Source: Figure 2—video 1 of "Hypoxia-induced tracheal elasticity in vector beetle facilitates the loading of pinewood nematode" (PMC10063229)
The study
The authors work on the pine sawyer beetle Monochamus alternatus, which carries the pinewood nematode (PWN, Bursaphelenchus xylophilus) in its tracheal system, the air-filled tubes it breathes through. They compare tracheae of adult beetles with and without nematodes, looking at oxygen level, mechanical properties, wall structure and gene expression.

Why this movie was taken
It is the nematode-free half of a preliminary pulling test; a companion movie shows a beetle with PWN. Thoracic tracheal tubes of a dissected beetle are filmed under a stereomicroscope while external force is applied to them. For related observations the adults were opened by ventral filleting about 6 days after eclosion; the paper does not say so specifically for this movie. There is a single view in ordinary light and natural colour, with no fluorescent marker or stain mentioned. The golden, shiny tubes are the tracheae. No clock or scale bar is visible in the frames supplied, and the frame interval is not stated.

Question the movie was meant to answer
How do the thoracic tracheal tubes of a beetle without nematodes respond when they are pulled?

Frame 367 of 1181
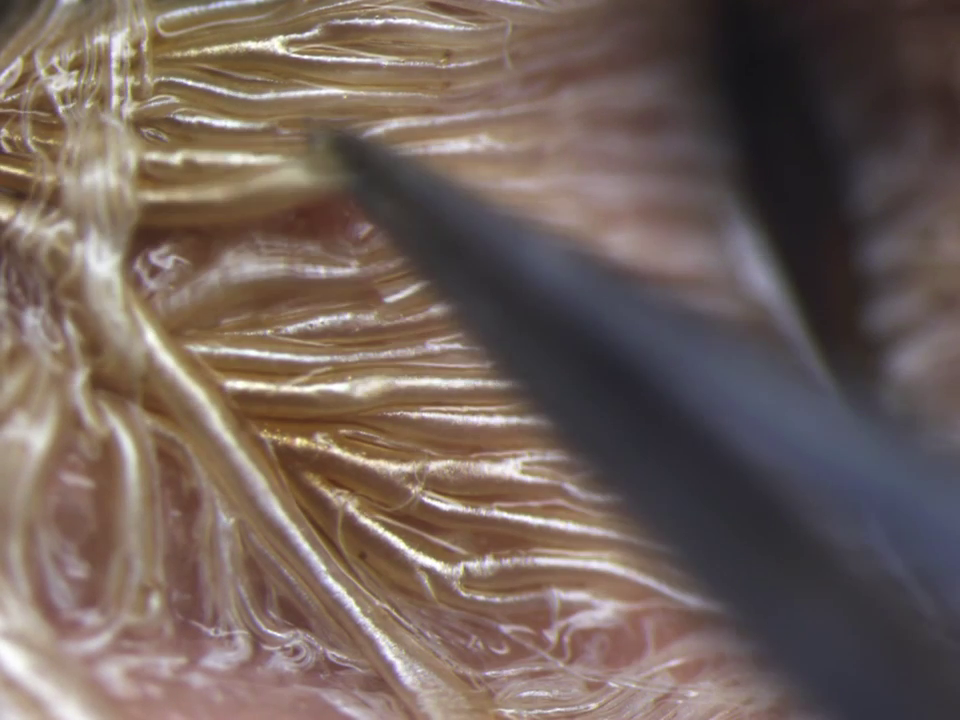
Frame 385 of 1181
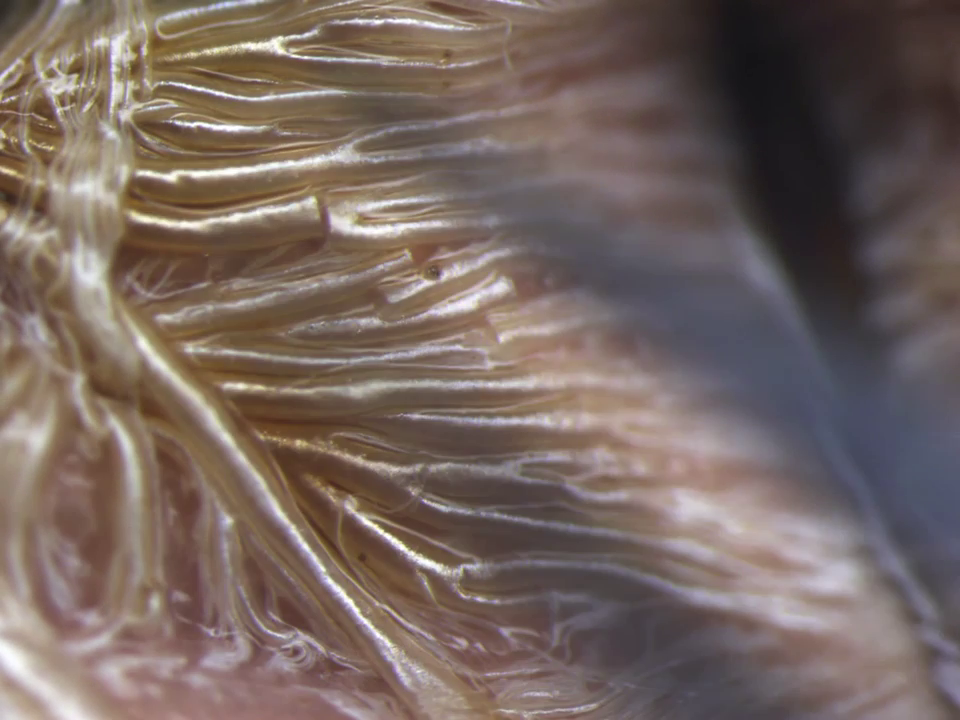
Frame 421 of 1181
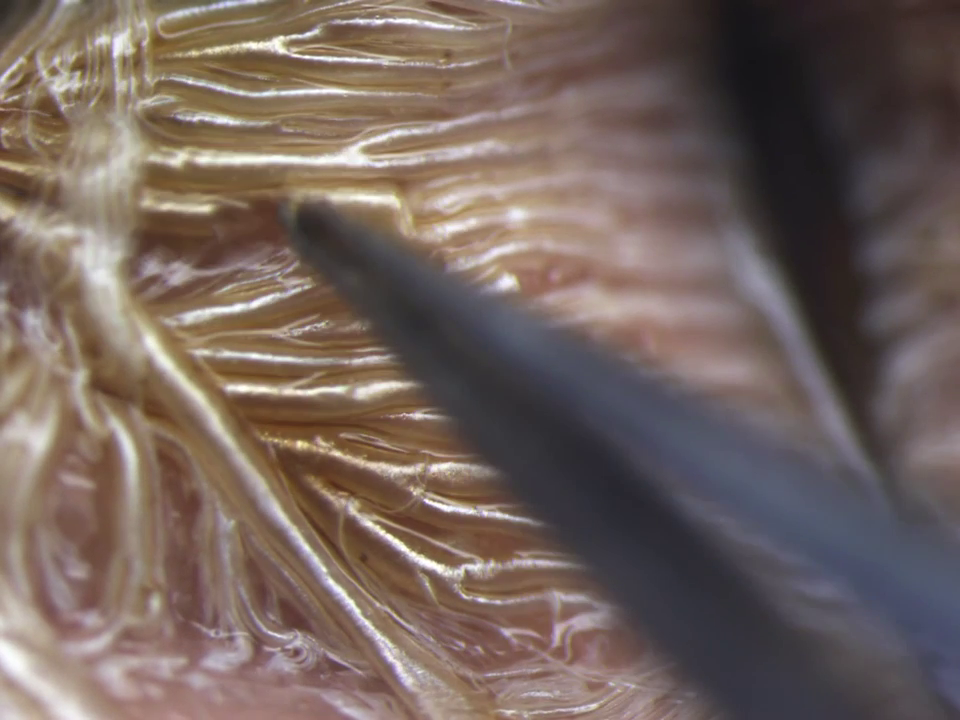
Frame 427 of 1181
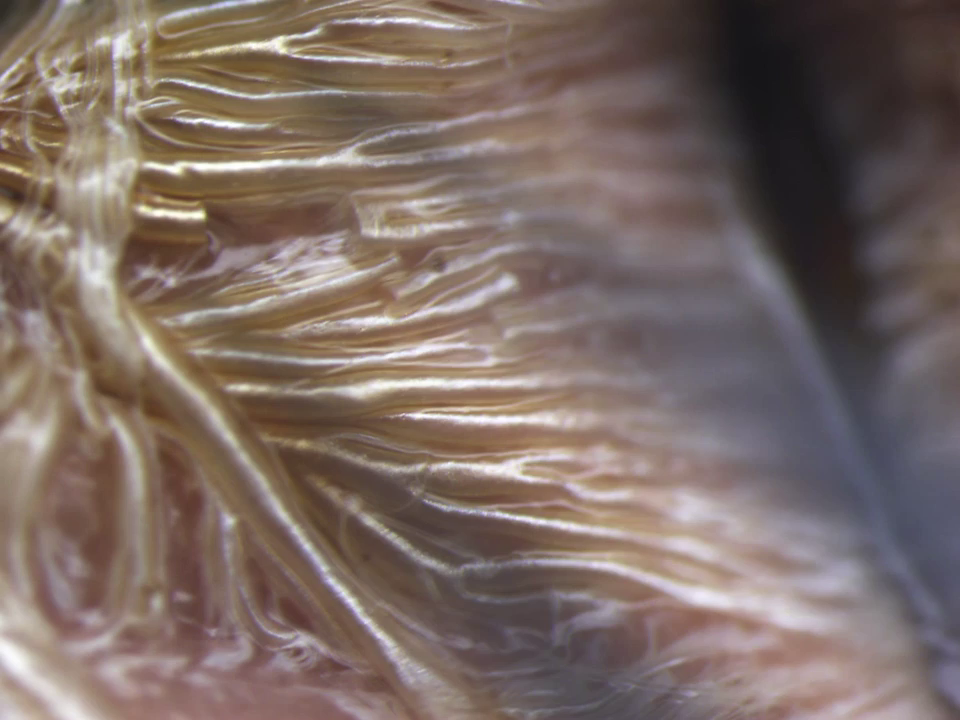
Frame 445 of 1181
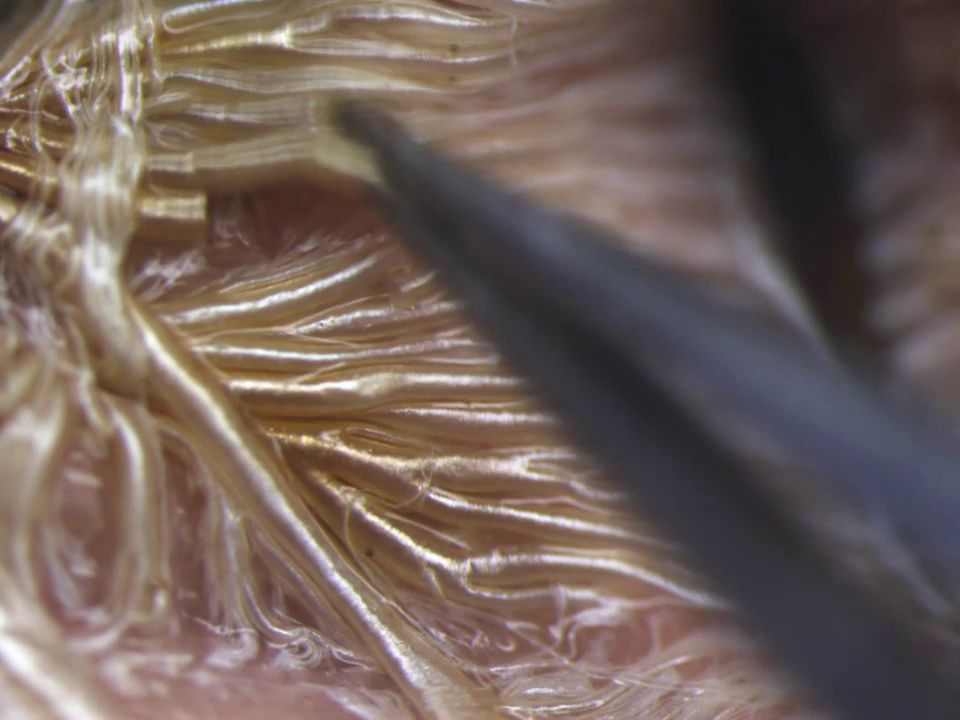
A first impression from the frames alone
Nematode-free tracheae repeatedly part by abrupt transverse breaks, with no visible unwound taenidial thread. Frames show square-cut, still rounded stumps at 385, 427, 537, 613, 847, 919 and 1105. Breaking is sudden, without a long neck or thread. Insect taenidia are ring-like or spiral folds, so a spiral could be expected to unwind or to let the tube draw out. Inference: cracks run around the thin intertaenidial cuticle, or taenidia here are mostly short rings. Pinching could also have started the cracks. This makes a clear baseline for the companion nematode movie.

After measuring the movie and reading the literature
Pulled beetle air tubes break near the forceps
In one film of one nematode-free pine sawyer beetle, air tubes pulled with forceps parted with blunt ends, and in eight of the ten breaks studied the break could be placed and lay close to where the forceps had closed, so the film cannot show how the tube wall itself cracks.

Insect tracheae are cuticle tubes stiffened by taenidia, ridges that run around or spiral along the wall (helical in fly trachea). The first reader saw nematode-free pine sawyer tubes snap square under forceps and suggested cracks between taenidia, or ridges built as short rings. Two tests would decide this: electron microscopy of the broken edges, and pulls on tubes held without pinching. Neither can be run on a stereomicroscope film, so the mechanism stays open.

What is seen is narrower. Blunt ends without a long neck appear in 10 of 10 partings laid out, all from one film and on fewer than ten tubes. Of six enlarged ends, four are clean and transverse, one is ragged and one carries strands. They last long after the break and are not blur.

Three parts of the description weaken. Most images change only every six frames, so suddenness cannot be judged, and some partings trail filmy strands. The one tube with a landmark stretched first: its fork moved from 215 to 317 px from the trunk, 1.47 times rest. Loops and strands lie at the thick-trunk break and beside a lower stump; they may be tracheoles or connective tissue.

Break position could be scored in 8 of 10 events. In all eight it lies within 25 px of where the forceps first closed, mean 11, against 111 expected for breaks anywhere along the free tube. The simplest account is failure at the grip. Several things count against leaning on this: event C does not fit, the thick trunk was not scored, some events share a tube, four stumps read slightly longer than the grip distance, the jaws often hide the break, and I read positions unblinded after seeing the paper. Nor does failure at a clamp explain why the edge is square.

The nematode movie also shows partings without long threads, in wetter, duller tissue, with too few clear ends to count. Its first frame already shows transverse gaps with no forceps in view, either earlier damage or an overlying strand, so I draw no contrast.

The paper says tubes with nematodes become longer and narrower before breakage and measures stiffness on tied tubes. Its figure of this test shows held tubes, not broken ends. Eight searches returned no fracture study of insect trachea, which does not show that none exists. What remains is a real appearance whose position is probably set by handling and whose cause is untested.

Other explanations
1. Tear runs around thin cuticle between taenidia. For: edges lie across the tube; Fig. 2C shows ridges with thinner wall between. Against: no ridge resolved at any of 6 enlarged ends; one is ragged. Compatible with a grip-started tear. Untested; about 0.4 as the path, 0.1 as what decides where the break starts.
2. Taenidia are mostly short rings. For: no obvious long coil. Against: a single taenidium, of the order of a micrometre in Fig. 2C, is probably too fine to see, and unidentified loops are present at one break. Untested; 0.15.
3. Tubes are brittle. Against: stretch and relaxation before parting in event C, 1 of 10. Not tested in the other 9; 0.1.
4. Sampling. Abruptness is limited by the 6-frame repeat, but blunt ends last: B's stump is still there 200 frames later (427 to 631).

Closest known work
Nearest, opened by passages: PMC10063229 (source). Same movies; reports breakage and relative elongation; what is left is the blunt end shape and its nearness to the grip, a handling effect. PMC4764556 (opened by passages): Drosophila taenidia are helical ridges likened to a coiled spring; no pulling in the passages read. PMC11521293 (opened by passages): chemical disruption of trachea; no mechanical failure in the passages read. Not opened: PMC7414880 (chitinases and airway stability in Drosophila), PMC5007674 (air-sac compression). Eight searches returned no insect-trachea fracture study; cockroach tracheal mechanics papers I recall were not found and are only a lead.

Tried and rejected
Identifying threads: filaments present but not nameable. Forceps travel as strain: about twofold in C, but the grip slid past the fork, so the fork was used. Comparing strain with the nematode movie: no landmark, likely slip. Width profiles for necking: spoiled by neighbours and reflections, so uniform thinning is untested. Break speed: limited by image repeats and unknown frame time.

